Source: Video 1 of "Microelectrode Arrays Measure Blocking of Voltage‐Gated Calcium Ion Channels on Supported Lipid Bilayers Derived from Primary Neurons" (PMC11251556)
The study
The authors collect membrane vesicles from neuron-like cells and primary rat neurons, fuse them into supported lipid bilayers on polymer microelectrode arrays, and use electrical impedance to study how a drug acts on calcium channels in those membranes. One cell source is SH-SY5Y, a human neuroblastoma line, used with and without a differentiation treatment.

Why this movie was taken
It records the differentiation treatment itself. Live SH-SY5Y cells in culture were imaged in an Incucyte live-cell system by label-free transmitted light (grey; no fluorescent markers), in a single panel. Medium with retinoic acid (3% serum) was applied for days 0-5, then medium with brain-derived neurotrophic factor, BDNF (1% serum), for days 6-10, with medium changes every other day. One frame every 3 h; the printed clock runs from 0d 6h to 10d 0h. It is assumed, not stated, that clock zero is the start of treatment. Field 0.88 x 0.65 mm; scale bar 200 µm.

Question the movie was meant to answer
What happens to the shape, number and arrangement of the cells over the ten days of sequential treatment, and when?

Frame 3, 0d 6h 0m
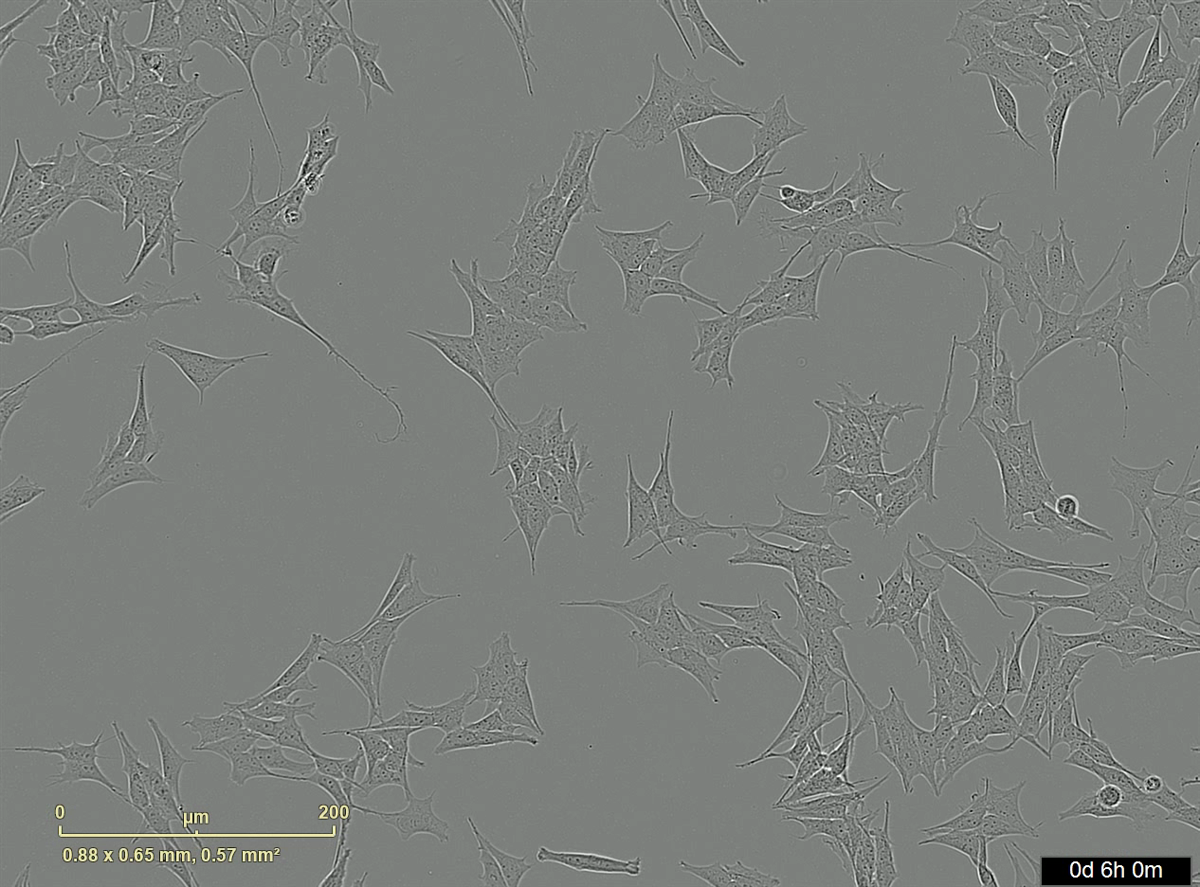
SH-SY5Y cells are neuroblastoma cells arrested partway along the sympathetic neuron lineage, so they keep dividing yet can still be pushed toward a neuronal state. From other work, retinoic acid acts through nuclear receptors to slow the cell cycle, start neurite programmes and raise TrkB, the BDNF receptor; BDNF then supports survival and neurite growth through TrkB's ERK and PI3K-Akt signalling, which matters as serum falls. The movie tests how far this sequence shifts the cells from proliferating to extending and connecting neurites.

At 6 h, the cells still look largely undifferentiated. Most are flat, polygonal or spindle-shaped, with nucleoli visible, and adhere side by side in islands, probably grown partly by local division, with much open substrate between them. Their processes are mostly short, tapered corners or spikes. A few cells already carry thin extensions, one well over 100 µm long, but undifferentiated cultures also contain such cells, so this cannot yet be credited to retinoic acid. A few cells have rounded up, either for mitosis or because they are dying; one frame cannot separate these. The open space leaves room for both proliferation and outgrowth, and nothing yet suggests a neurite network.

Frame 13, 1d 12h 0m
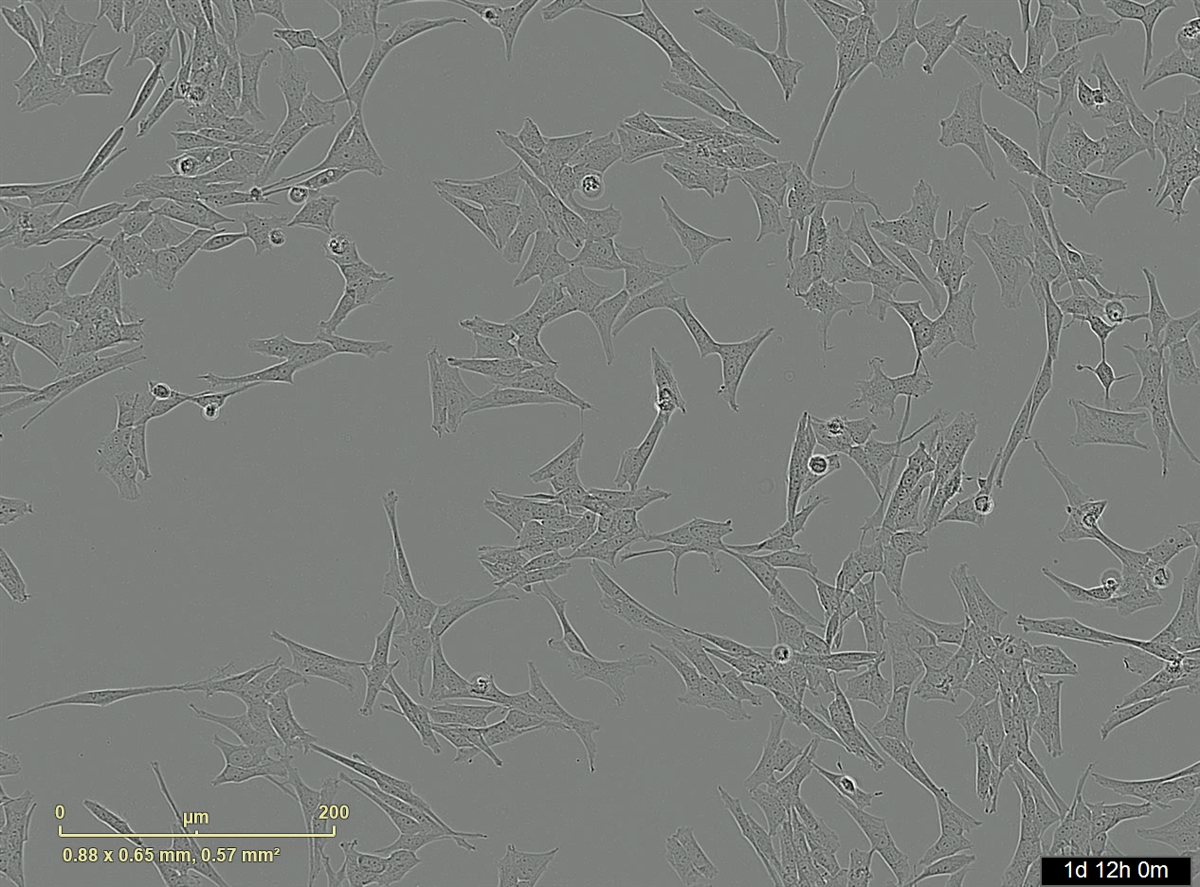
Over these 30 hours the cells keep dividing and migrating, with little sign yet of a neuronal programme. At 15 h two touching round cells sit within an island, the form of a division just finishing, so at least some rounding is mitotic. By 1d 12h the islands have loosened and joined into irregular chains, and more cells occupy the field, probably through division plus some migration in from outside, though the large gap on one side remains open.

Many cells are spindle-shaped, but their ends are mostly broad, tapering cell bodies rather than thin neurites. The long thin extensions seen at 6 h did not persist in place as cells moved, so they were probably trailing or exploratory processes. Continued division fits retinoic acid acting slowly, through transcription.

Rounded cells are more numerous at the end, several with coarse, granular contents. That suggests some death, perhaps from lowered serum or retinoic acid, alongside mitosis, but their fates are unresolved.

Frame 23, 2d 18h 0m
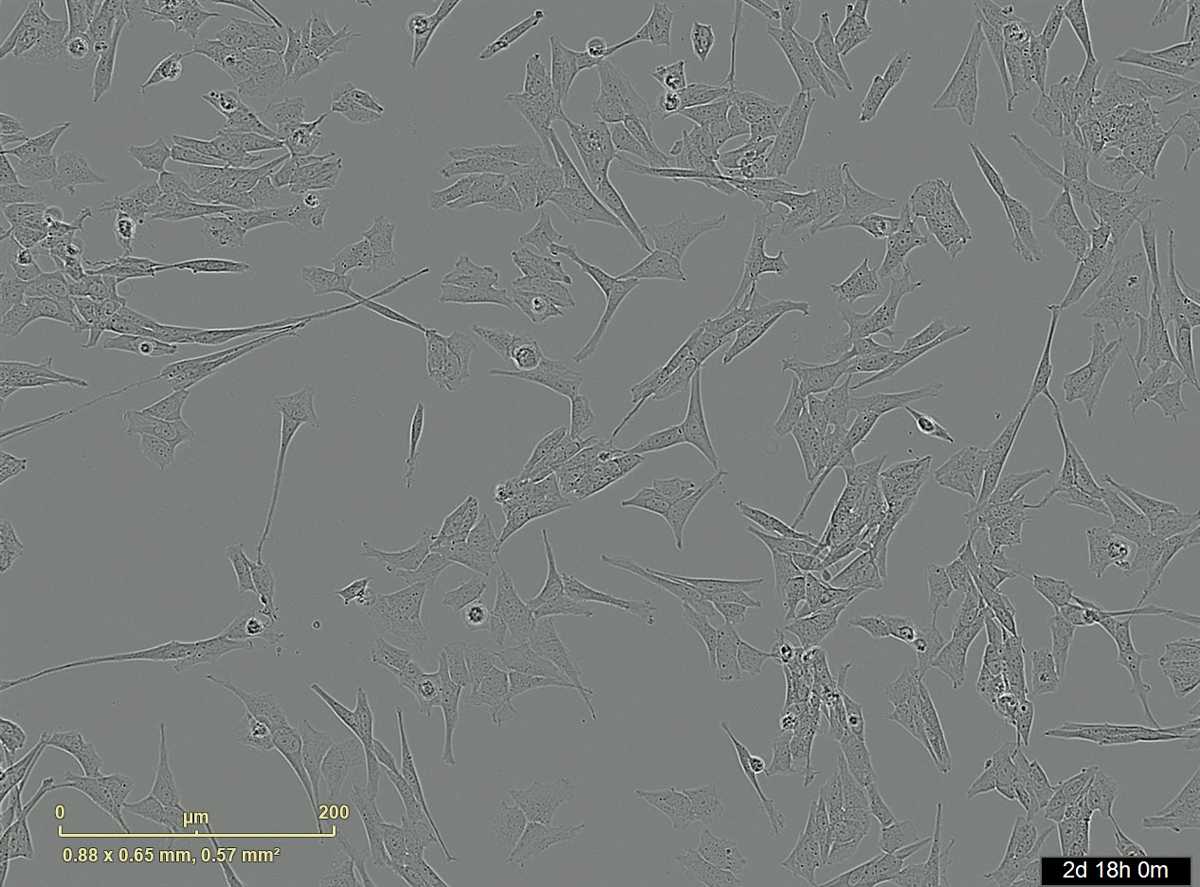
The culture has moved from net expansion toward rearrangement. Cells cover about 41% of the field, against 43% thirty hours ago, so proliferation has probably slowed or is being offset by loss, as retinoic acid and low serum would predict; coverage alone cannot separate these.

At 1d 21h many cells briefly draw in their edges and shorten, just as rounded, granular cells begin to thin out; their numbers fall by about half between 1d 18h and 2d 6h and then return. A medium change near day 2 would explain both, by washing away loose dead cells and disturbing the attached ones. Turnover therefore continues.

Some cells now extend longer, thinner processes. In the open gap, a small cell with only a short tail at 2d 12h carries a process of about 100 µm by 2d 18h. Measured against its neighbours, its body stays almost in place while the tip advances at roughly 10 µm per hour until it touches a neighbour, so active, growth-cone-like extension explains this better than a tail stretched by a departing body. Most cells remain flat or spindle-shaped, with no network. Elsewhere, cells pack into tight, overlapping columns, suggesting cell–cell adhesion holds them together while others migrate.

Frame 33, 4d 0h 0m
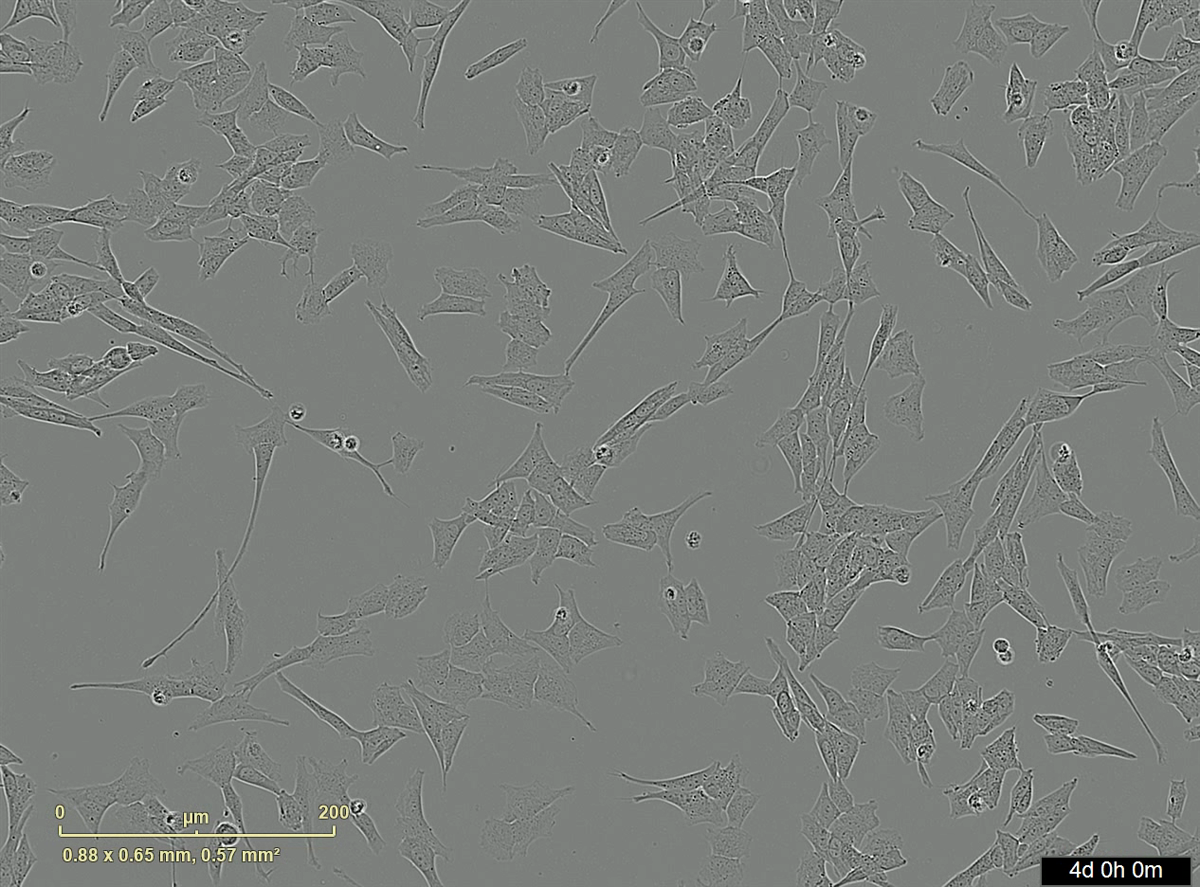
The population is mostly turning over and rearranging rather than expanding: cells still cover about 40% of the field, with cell loss probably offsetting any continuing division. Rounded, coarsely granular cells accumulate until 3d 18h, to about twice the day-2 peak, then fall by more than half within 3 h. This repeats the earlier dip about two days later, strengthening the idea that medium changes wash away loose, dying cells. A pair that appears to stay round from 3d 9h to 3d 18h is too slow for ordinary mitosis, though other rounded cells may be dividing.

The cell in the open gap keeps extending. Its body stays close to its former place while its thin process lengthens to nearly 200 µm, advancing past another cell, although overlap obscures part of its path. This supports growth-cone-driven extension, presumably supported by microtubules.

Such outgrowth remains exceptional. Other long spindles withdraw or disperse, most cells stay broad and mobile, and the columns reflect contacting cell bodies, not a neurite network.

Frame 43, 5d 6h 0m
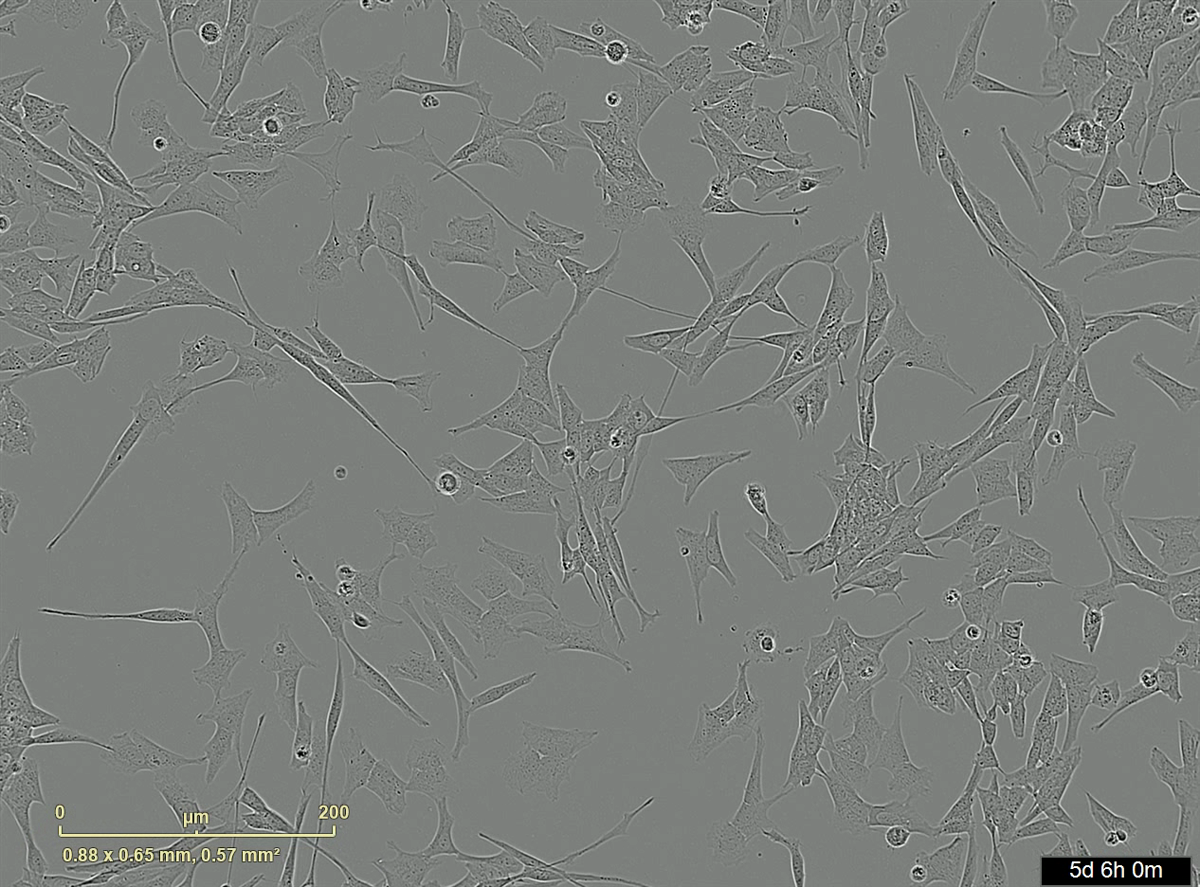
The cells are becoming more elongated and joining into longer chains, still probably under retinoic acid. The shift is visible before day 5, so it need not involve BDNF, which would at most have just been added. More cells now carry thin processes or spindle ends that reach neighbours. On the right, a spindle cell stretches toward a neighbouring column and bridges it by 4d 21h; the columns then converge on a compact cluster. Adhesion and actomyosin pulling, with migration along neighbours, could explain this.

A long process does not mean that a cell has left the cycle. The gap cell keeps its process through 5d 0h, touching another cell. At 5d 3h its body is replaced by two touching, refractile round bodies, and only a straight thread of about 90 µm still runs along the old path. By 5d 6h the thread is gone and spread cells, with a process pointing another way, occupy the spot. This sequence fits mitosis, with the thread left as a retraction fibre; a brief non-mitotic contraction is less likely given the pair.

In the cluster, one large and two small touching rounded cells at 4d 21h are gone 3 h later, consistent with division and re-spreading, or detachment. The links between cells are still mostly stretched bodies, not a neurite network.

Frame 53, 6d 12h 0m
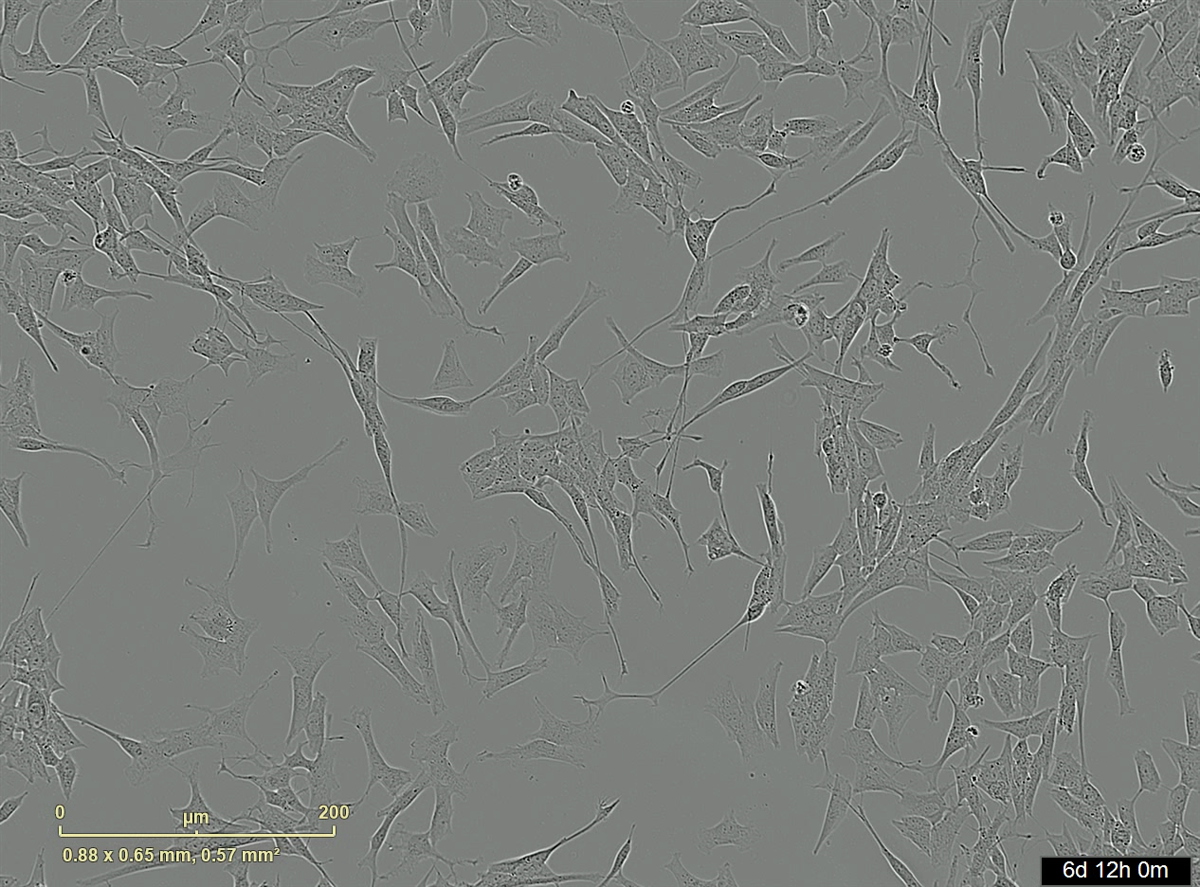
The culture shifts toward finer, more neurite-like outgrowth. Rounded, granular cells accumulate until 5d 21h, to around 50, and only a handful remain 3 h later: a third clearance about two days after the last, and the sharpest. This is probably the medium change that introduced BDNF, so the elongation at 5d 6h, which I left open to just-added BDNF, more likely arose under retinoic acid.

By 6d 3h some cells have slimmer bodies and thread-like processes, and by 6d 9h long, fine processes are more abundant than at any earlier time. By 6d 12h one kinked process of over 100 µm crosses the gap beside the right-hand column with a side branch, and below the central cluster another ends in a spread, forked foot resembling a growth cone. Such speed suggests direct cytoskeletal remodelling, probably in cells primed by retinoic acid. TrkB signalling through PI3K and Rac could drive it, but so could the serum drop, which relieves RhoA-driven contraction in other neuroblastoma cells; this movie cannot separate them.

Broad, flat cells and packed columns persist, and covered area stays near 44%.

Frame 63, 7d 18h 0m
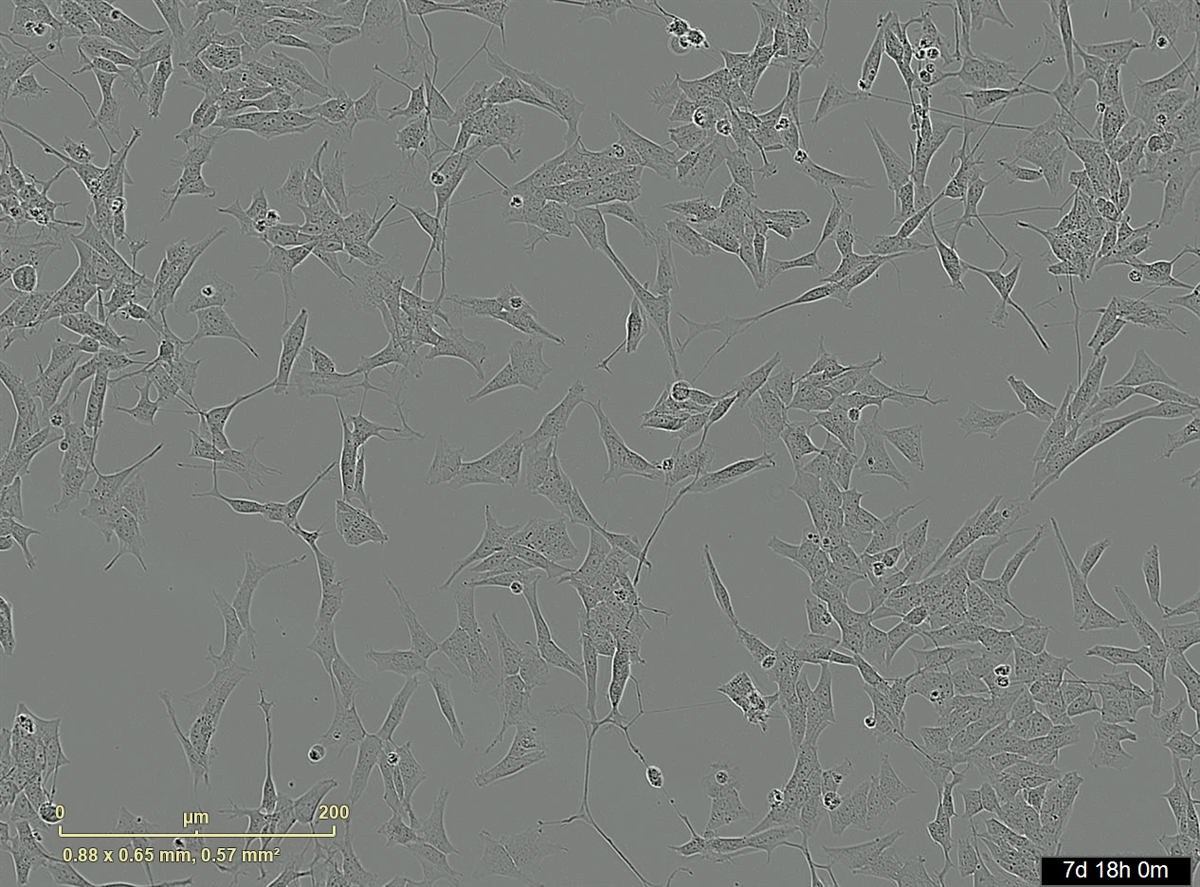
Below the central cluster, the cells keep a fine track in use while bodies and branches change around it. From the column above, a process over 150 µm long reaches down by 6d 21h. By 7d 3h slender bodies lie in line along this path, above branched tips; at 7d 6h a round, double-contoured body sits on it, and 3 h later that is gone, through division, contraction or departure. At 7d 12h a thread of more than 100 µm still follows nearly the same route, and the forked process of about 100 µm at 7d 18h lies there too. The processes themselves may be replaced between frames, but the route outlasts the individual bodies, so anchored strands could guide both outgrowth and migration.

Across the field, fine processes stay at least as abundant as at 6d 12h until about 7d 9h and then ease off, while many other cells become broader and polygonal. Fading BDNF signalling or weak microtubule stabilisation could explain this; neither is tested here. The long left-hand strands also break into looser, wider groups, so they were adhesive, migrating chains rather than stable connections.

Rounded, granular cells accumulate again, suggesting continuing death. At one junction, small refractile bodies at 7d 12h replace a large round cell seen 3 h earlier, consistent with apoptotic fragmentation, although division remains possible. Covered area edges up from 44% to 47%, so proliferation or immigration slightly exceeds loss.

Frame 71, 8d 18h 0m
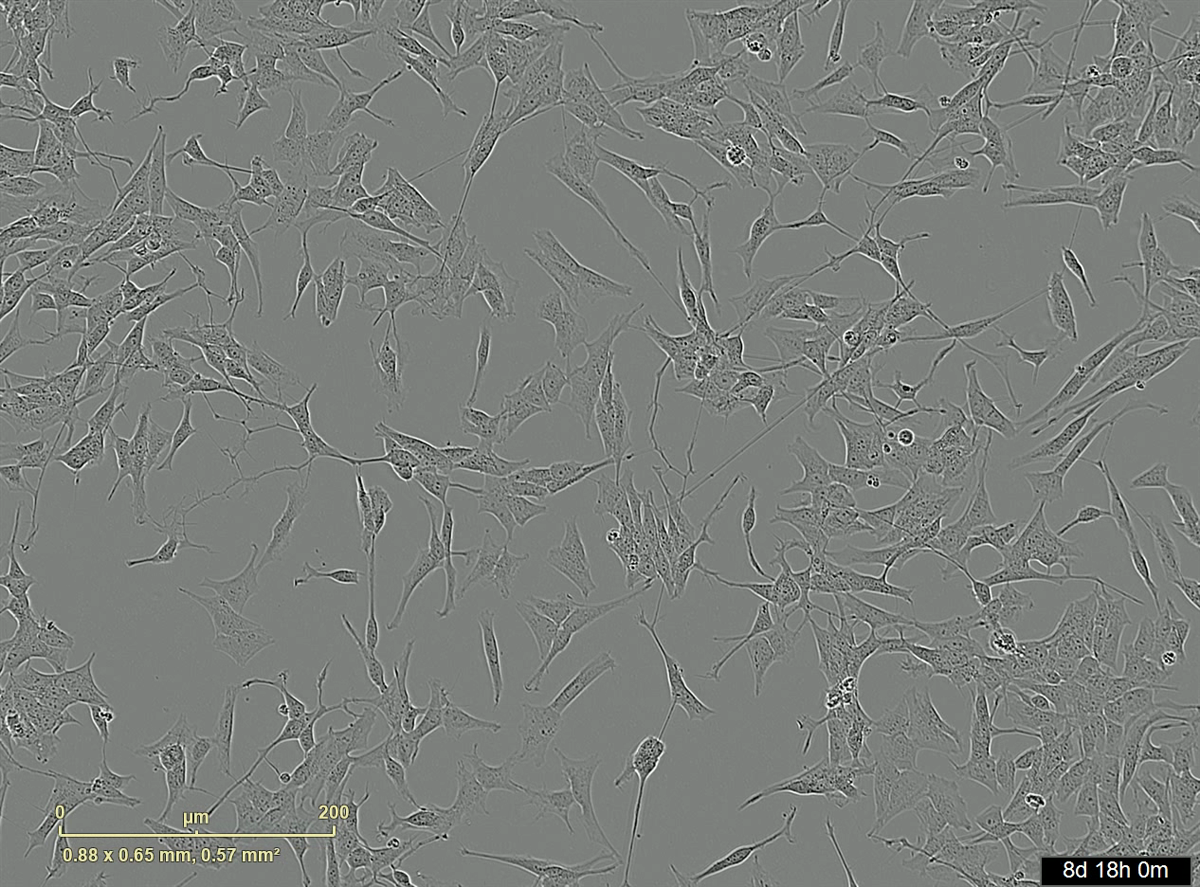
The cells lose and regrow their fine processes, and the field begins to fill. Rounded, granular cells are plentiful at 7d 21h and less than half as many by 8d 3h, about two days after the last clearance. At 8d 0h many cells are smooth and short-ended and detectable fine-process length has roughly halved; by 8d 6h it has recovered. A medium change would first detach weakly anchored tips and then allow regrowth, through renewed BDNF signalling, fresh nutrients or recovery from the disturbance itself.

Covered area rises from 47% to 54%, the first strong gain since day 1. Since many bodies are also slimmer, cell number has probably increased, through division, immigration or both.

By 8d 18h a cell at the end of the left-hand chain carries winding, branched threads over 100 µm across open substrate. Their bends and branches favour growth-cone exploration over stretched tails. Other thin processes run down from the central cluster, and a straight one seems to link it with cells to the right, though contact does not show synapses.

Below, a cell apparently keeps its descending process from 8d 3h, then rounds its body by 8d 18h; this could be mitosis with the process retained, or early death. Many broad, packed cells remain, so differentiation is still uneven.

